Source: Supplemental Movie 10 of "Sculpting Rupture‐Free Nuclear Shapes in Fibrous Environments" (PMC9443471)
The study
The authows make suspended polystyrene fiber networks of controlled diameter and spacing, coat them with fibronectin, drop suspended cells onto them, and study how cell shape, contractile force and the nucleus depend on the fibers a cell contacts.

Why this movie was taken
It belongs to the part on cells attached to several fibers of the same diameter, for comparison with cells on one or two fibers. The cells in this part are C2C12 mouse myoblasts; the movie label does not name the cell line. No drug or genetic treatment is mentioned. It is a single panel of greyscale time-lapse optical microscopy with no fluorescent marker described. The closely spaced, roughly horizontal lines are 350 nm fibers; the two thick, bright, near-vertical lines labelled 2000 nm are the support fibers to which they are fused. In this study, fiber bending is used to read cell force. The printed clock (h:min) runs from 00:00 to 01:00; the methods give 1–3 min between images. Scale bar 50 µm.

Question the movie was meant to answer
How do the shape of a cell and the fibers it touches change, if at all, during the first hour on three 350 nm fibers?

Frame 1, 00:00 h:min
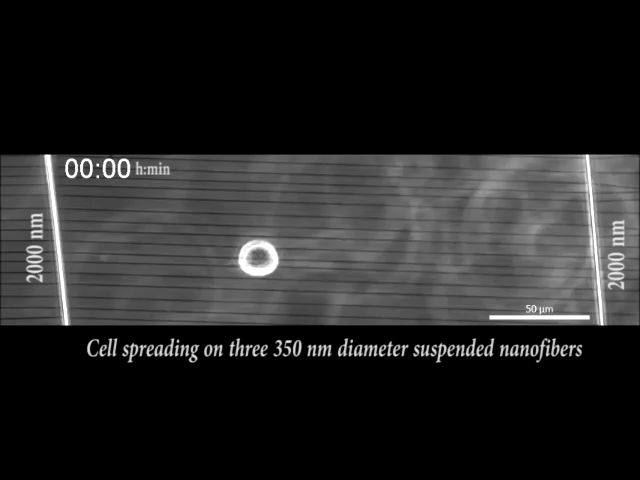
A single cell, probably a C2C12 myoblast, has just settled from suspension onto a fibronectin-coated fiber array and has yet to spread. It is still a sphere, about 20 µm across including its bright phase-type halo, which marks a tall, rounded body, and no protrusion is visible along any fiber. Its cortex, an actomyosin shell under tension, probably holds this shape. About three 350 nm fibers, roughly 5 µm apart, pass beneath it, and they run straight on either side, so the cell is not yet pulling on them measurably.

In other work, integrins bind fibronectin, cluster and recruit talin and vinculin, while Arp2/3- and formin-driven actin assembly pushes membrane outward. On suspended fibers, adhesion is available only along these thin lines, so the membrane must advance along them or bridge the gaps between them. As adhesions mature, myosin II loads them and the cell flattens and contracts.

The 350 nm fibers, fused at both ends to stiff 2000 nm supports about 270 µm apart, are slender enough to bend, so inward deflection would report contractile force. The experiment asks whether, and in what order, the cell elongates, flattens and bends its three fibers within an hour. Adhesions, actin and the nucleus are unlabelled and must be inferred.

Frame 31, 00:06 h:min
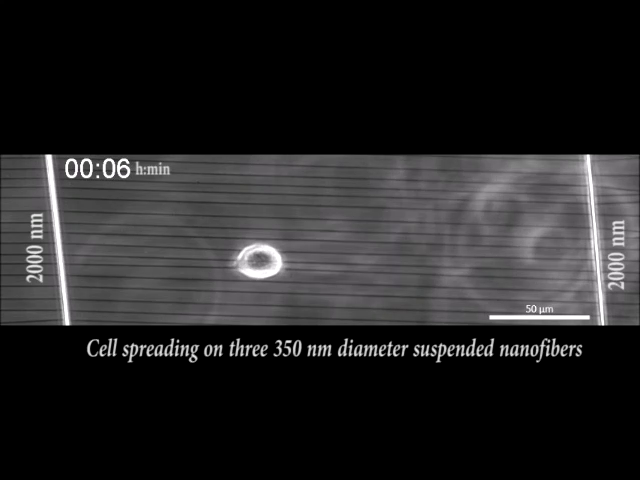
The cell has begun to spread, and it does so along the fibers rather than equally in all directions. By 3 min its body is slightly drawn out along the fiber axis. By 6 min it is an oval about 23 µm long and 17 µm across, compared with a near-circle of about 20 by 18 µm at the start. The end facing the nearer support now has a small, less refractile tip lying on a fiber, where the halo is broken, so the margin there has probably thinned into a first protrusion. The rest of the halo remains bright, so the body is still tall.

The likely cause is that new integrin–fibronectin contacts form where membrane touches a fiber, and actin assembly pushes membrane forward there, while the unsupported flanks stay held in by cortical tension. Passive sagging could contribute to the oval, but would not readily explain a local tip.

The cell may already be drawing its outer fibers together: beside it, on both sides, each sits about 0.3 µm further inward relative to untouched neighbours, which keep their spacing within about 0.1 µm. At this size the shift is only just readable, and the tension of a rounded cortex adhering to the fibers could cause it without stress fibers or mature adhesions.

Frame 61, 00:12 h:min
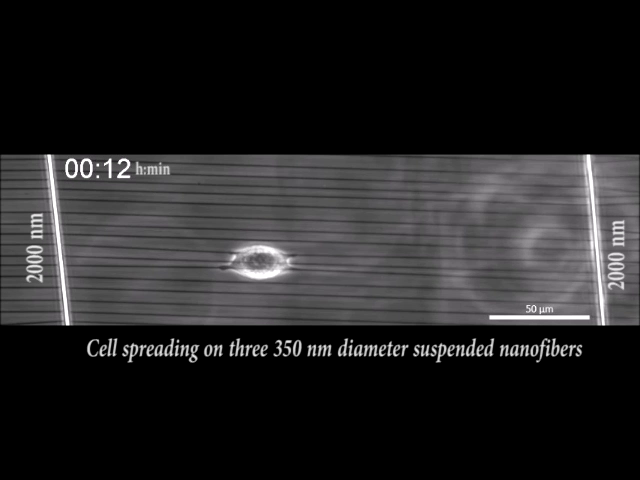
The cell has switched from rounding out into an oval to actively extending along its fibers, and it now does so at both ends. At 9 min a thin, dark tip already reaches a few µm beyond the body on the lower fiber, at the end facing the farther support. By 12 min a thicker tip runs along the same fiber toward the nearer support, and the far end is forked, with points on the upper and lower fibers and a concave margin between them. The cell then spans roughly 40 µm tip to tip while staying about 17 µm wide.

That concavity suggests membrane anchored at fiber contacts and pulled inward by cortical tension across the unsupported gap. Actin assembly and new integrin adhesions probably drive the tips, since passive sagging would not easily make such narrow, fiber-bound extensions. The halo has broken at both ends but persists along the flanks, so the ends are thinning first while the middle remains tall.

The outer fibers now bend inward clearly beside the cell, each by about 0.7 µm at 9 min and 1 µm at 12 min, while the middle fiber and the untouched neighbours hold their course. The cell thus pulls across its fibers as it sends out its first long tips. Cortical and bridging-membrane tension, myosin II loading of new adhesions, or both could supply the force.

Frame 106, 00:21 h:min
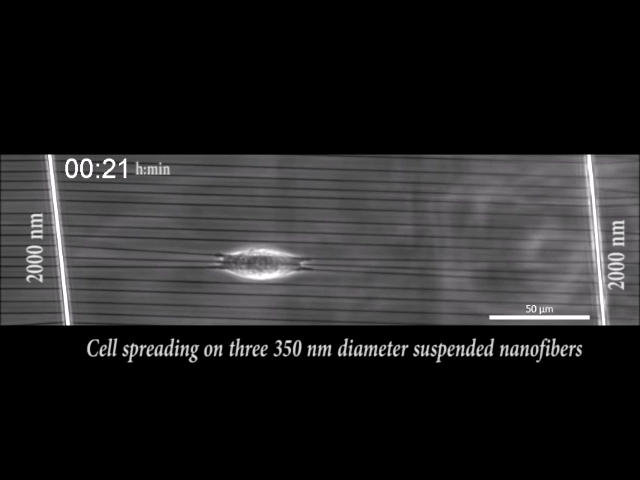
The cell is now elongating as a whole along its fibers, with the body advancing behind its tips. The body, measured between the concave end margins, lengthens from about 30 to 40 µm, slowly at first and then faster. Both ends contribute, while width falls only slightly, to about 16 µm. Tip-to-tip length hardly grows between 15 and 18 min, then exceeds 50 µm by 21 min. The thick tip facing the nearer support has thinned by 15 min, as a stouter one appears at the opposite end; both ends are now forked on the outer fibers.

The granular interior spreads toward the ends as the halo narrows along the flanks, so cytoplasm is probably filling the space behind new adhesions as the cell flattens.

The cell pulls its outer fibers steadily further inward: where they meet the cell, the displacement of each about doubles over these 9 min, from 1 to nearly 2 µm, and at both ends alike. Bending therefore grows even during the pause in tip advance, so it is not simply a by-product of elongation. Rising myosin II load on adhesions is the likely cause, although cortical tension in the membrane bridging the fibers could also contribute.

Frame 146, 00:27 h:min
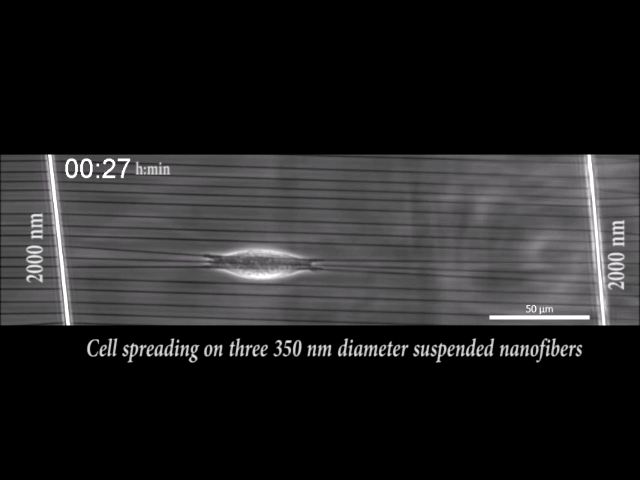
The cell keeps elongating at about the same pace, becoming a spindle whose body fills in behind both advancing ends. Between the concave end margins it lengthens from about 39 to 49 µm, roughly 5 µm per 3 min and about equally at each end, while its width falls only to about 15 µm. Tip-to-tip span reaches about 60 µm. This symmetry suggests that protrusion and adhesion continue at both ends, with no sign yet of one end leading migration.

The upper flank, bumpy at 21 min, is a smooth arc by 24 min. The cell has probably drawn on folded membrane or small blebs as its cortex tightened along the fibers. The bright flank halo narrows but persists, so the middle is flatter yet still thick.

The cell pulls both outer fibers in a little further, by roughly another 0.3–0.5 µm each, to about 2–2.5 µm at the tips; the middle fiber hardly moves. The two outer fibers, 9.5–10 µm apart at rest, are now held about 6 µm apart at the nearer end and 5 µm at the farther one. This matched pull from both sides fits contraction across the cell through its adhesions, though bridging-membrane tension could still contribute.

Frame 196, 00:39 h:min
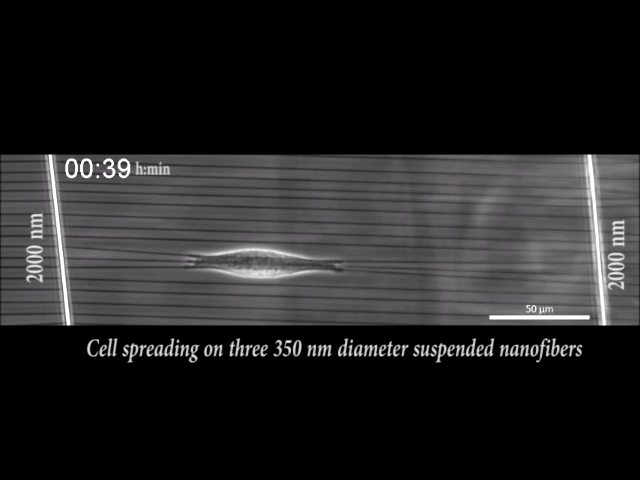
The cell is still spreading at nearly the same rate, and its ends are now narrowing into arms on either side of a thick middle. Tip-to-tip length grows from about 60 to 79 µm in 12 min, with each end adding 8–10 µm, so spreading remains nearly symmetric. Width, including the halo, falls only from about 15.5 to 15 µm. The flanks have turned concave near the arms, while the halo stays bright around the middle. This bulge probably holds the nucleus, which resists thinning more than the cytoplasm being drawn into the arms.

The end facing the nearer support has three prongs, consistent with three gripped fibers. Here the fibers lie about 3 µm apart, against 5.7 and 4.2 µm at rest, and that spacing changes little as the end advances, so the cell draws new stretches of fiber together as it goes. The opposite end, about twice as far from its support, holds them closer still, at about 2.6 and 1.8 µm, as expected if similar forces act where the fibers bend more easily. Actomyosin contraction acting through adhesions is the likely cause, helped by tension in the concave bridging membrane; their shares cannot be separated here.

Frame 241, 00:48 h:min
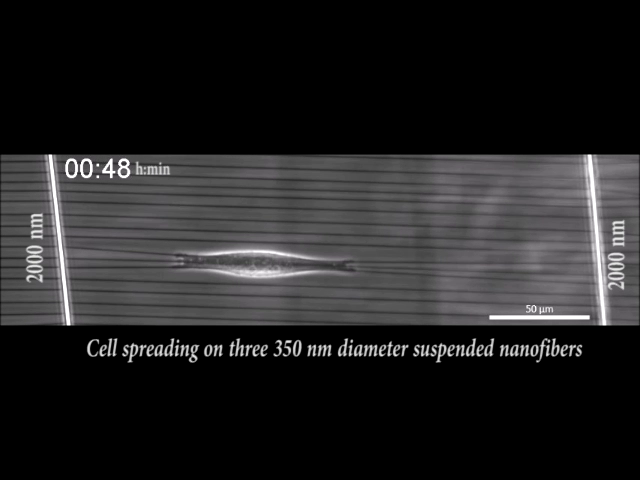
The cell keeps elongating along its three fibers, perhaps slightly more slowly, and its thick middle is now giving up material to the arms. Tip-to-tip length rises steadily from about 79 to 91 µm in 9 min, roughly 4 µm per 3 min, with each end adding about 6 µm, so neither end yet leads. Width including the halo drops by about 1 µm to roughly 14 µm, and the bulge becomes a longer, shallower spindle. A faint curved outline is visible inside it from 42 min, possibly the nuclear edge showing through as the cell flattens, though a vacuole or membrane fold could look similar.

The pronged end near the closer support still holds its fibers about 3 µm apart, so inward deflection has held rather than grown. Because a fiber resists bending more near its fused end, keeping that gap while advancing probably needs steady or slightly rising actomyosin force, shared with bridging-membrane tension.

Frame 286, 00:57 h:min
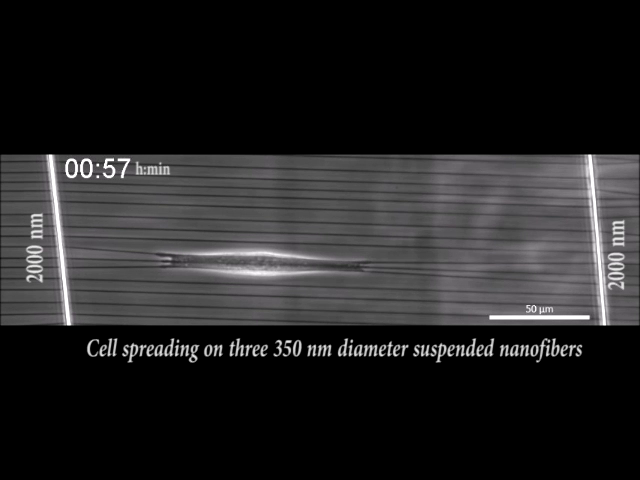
The cell keeps elongating symmetrically along its three fibers while its middle flattens. Tip-to-tip length grows from about 91 to 107 µm in 9 min, with each end adding roughly 8 µm, about 5 µm per 3 min overall. Adhesion and actin-driven protrusion probably still continue at both ends, and neither leads as in migration. Within each end, however, the lead changes hands: near the closer support the upper prong starts level with or just behind the lower one and is about 2 µm ahead by 57 min, and at the far end the lower prong leads at 51 min but trails the upper by 57 min. The fiber contacts of one end thus seem to advance partly independently.

Width including the halo falls from about 14 to 12.5 µm, and the flank halo is softer, especially on the lower side. The bulge is merging into longer arms, so cytoplasm is probably still moving outward and the nucleus may be flattening or stretching, though its edge cannot be traced.

The end nearer its support advances onto new stretches yet still holds its fibers about 3 µm apart. Because it keeps this pinch closer to the fused ends, both outer fibers slope inward slightly more steeply than at 48 min. Contraction therefore appears to be maintained, or to rise slightly, with no sharp increase in pulling.

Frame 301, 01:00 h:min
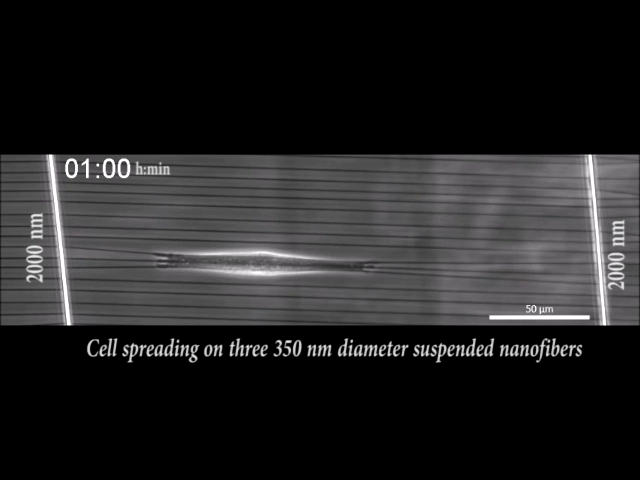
The cell is still spreading at the end of the hour, now through different prongs. At the far end the upper and middle prongs advance about 3–4 µm, the middle one emerging as a distinct tip almost level with the upper, while the lower prong trails by about 5 µm. At the end nearer its support the upper tip hardly moves, while the middle and lower prongs gain roughly 1–2 µm and close part of the gap. Adhesion and actin protrusion are therefore probably regulated fiber by fiber, with some lagging prongs catching up. Tip-to-tip length reaches about 111 µm, while the middle stays about 12 µm wide and its upper flank becomes more peaked, perhaps as tense cortex stretches over the nucleus.

The outer fibers keep their inward deflection of about 2 µm or more at each end: near the closer support the upper one slopes toward the cell, and the lower one runs nearly level or slightly upward while untouched neighbours slope down. The cell thus draws both toward the middle fiber with steady force, probably actomyosin contraction plus membrane tension.

Over the hour, the sphere became a spindle over five times longer. Fiber bending began with the first extension, grew for about half an hour and then held at the tips while the cell kept lengthening. Nothing shows that spreading has reached a plateau.

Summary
A cell, probably a C2C12 myoblast, turns from a sphere into a long spindle by adhering along its fibers. At 00:00 it is round, about 20 µm across, on straight fibers. By 00:06 it is oval with a first small tip, and by 00:12 narrow, fiber-bound tips extend from both ends, with a concave margin between two of them. Integrin–fibronectin adhesion and actin assembly probably drive these tips, while cortical tension holds in the unsupported flanks.

From 00:12 to 01:00 tip-to-tip length rises, after a slow spell until 00:18, almost steadily: 40, 60 (00:27), 91 (00:48) and 111 µm. Width, including the halo, falls from 17 to 12 µm as cytoplasm fills the arms around a thick middle. This probably holds the nucleus, as it does in the study's movie of a nucleus-labelled cell on one 200 nm fiber. Inward bending of both outer fibers starts with the first extension: barely readable at 00:06, about 1 µm each at 00:12, nearly 2 µm at 00:21 and 2–2.5 µm at 00:27, then largely held. Actomyosin contraction is the likely cause, with a contribution from cortical and bridging-membrane tension, especially early.

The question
Both the cell and its fibers change, and they change together. The cell elongates more than fivefold along the fibers, extending from both ends, narrows and flattens, with little net displacement (00:00, 00:12, 00:27, 00:48, 01:00). The outer fibers, 9.5–10 µm apart at rest, are pulled inward from about 00:06–00:09, at both ends. From 00:27 they are held about 6 µm apart at the end nearer its support and 4.5–5 µm at the other, while the middle fiber shifts by well under 1 µm and untouched fibers stay put.

The movie answers the shape question clearly and the fiber question well for displacement. The onset is uncertain by one or two images, force is not calculated here, and the fibers cannot be followed inside the cell body. Spreading has not plateaued by 01:00.

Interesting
1. Elongation stays near 1.6 µm/min from 00:18 to 01:00, though the cell more than doubles in length. Membrane supply and tension may not yet limit spreading, perhaps because folds or blebs provide a reserve; in epithelial cells spreading on a flat surface, tension settles to a constant value as excess membrane is used up [PMC3728925]. I am confident of the rate in this one cell, but not of the cause. Membrane-tension probes, or osmotic swelling before seeding, could test it.

2. Fiber bending and elongation separate in time. Bending rises for about 27 min and then holds at the tips, while the cell goes on lengthening, and the pinch is kept even as one end nears a support, where bending should be harder. On flat surfaces, fibroblasts show very low traction during their fast middle phase of spreading [PMC2581916], whereas this cell pulls visibly from its first tips; soft fibers may simply reveal small forces. Force may be regulated to hold this geometry, or crowded cytoplasm may stop the fibers closing further. I am confident of the timing, less so of the cause. Blebbistatin during spreading, with fiber tracking and force modelling, would separate active contraction from passive tension.

3. Prongs of one cell end advance unevenly. Near the closer support the upper prong overtakes the lower between 00:48 and 00:57, then pauses while the others gain; at the far end the lower prong leads at 00:51 and trails by 01:00. Each fiber contact may have its own adhesion cycle, or a more deflected fiber may slow its prong. My confidence is low to moderate, since differences are a few µm in one cell. Paxillin and actin reporters imaged every few seconds could test it.

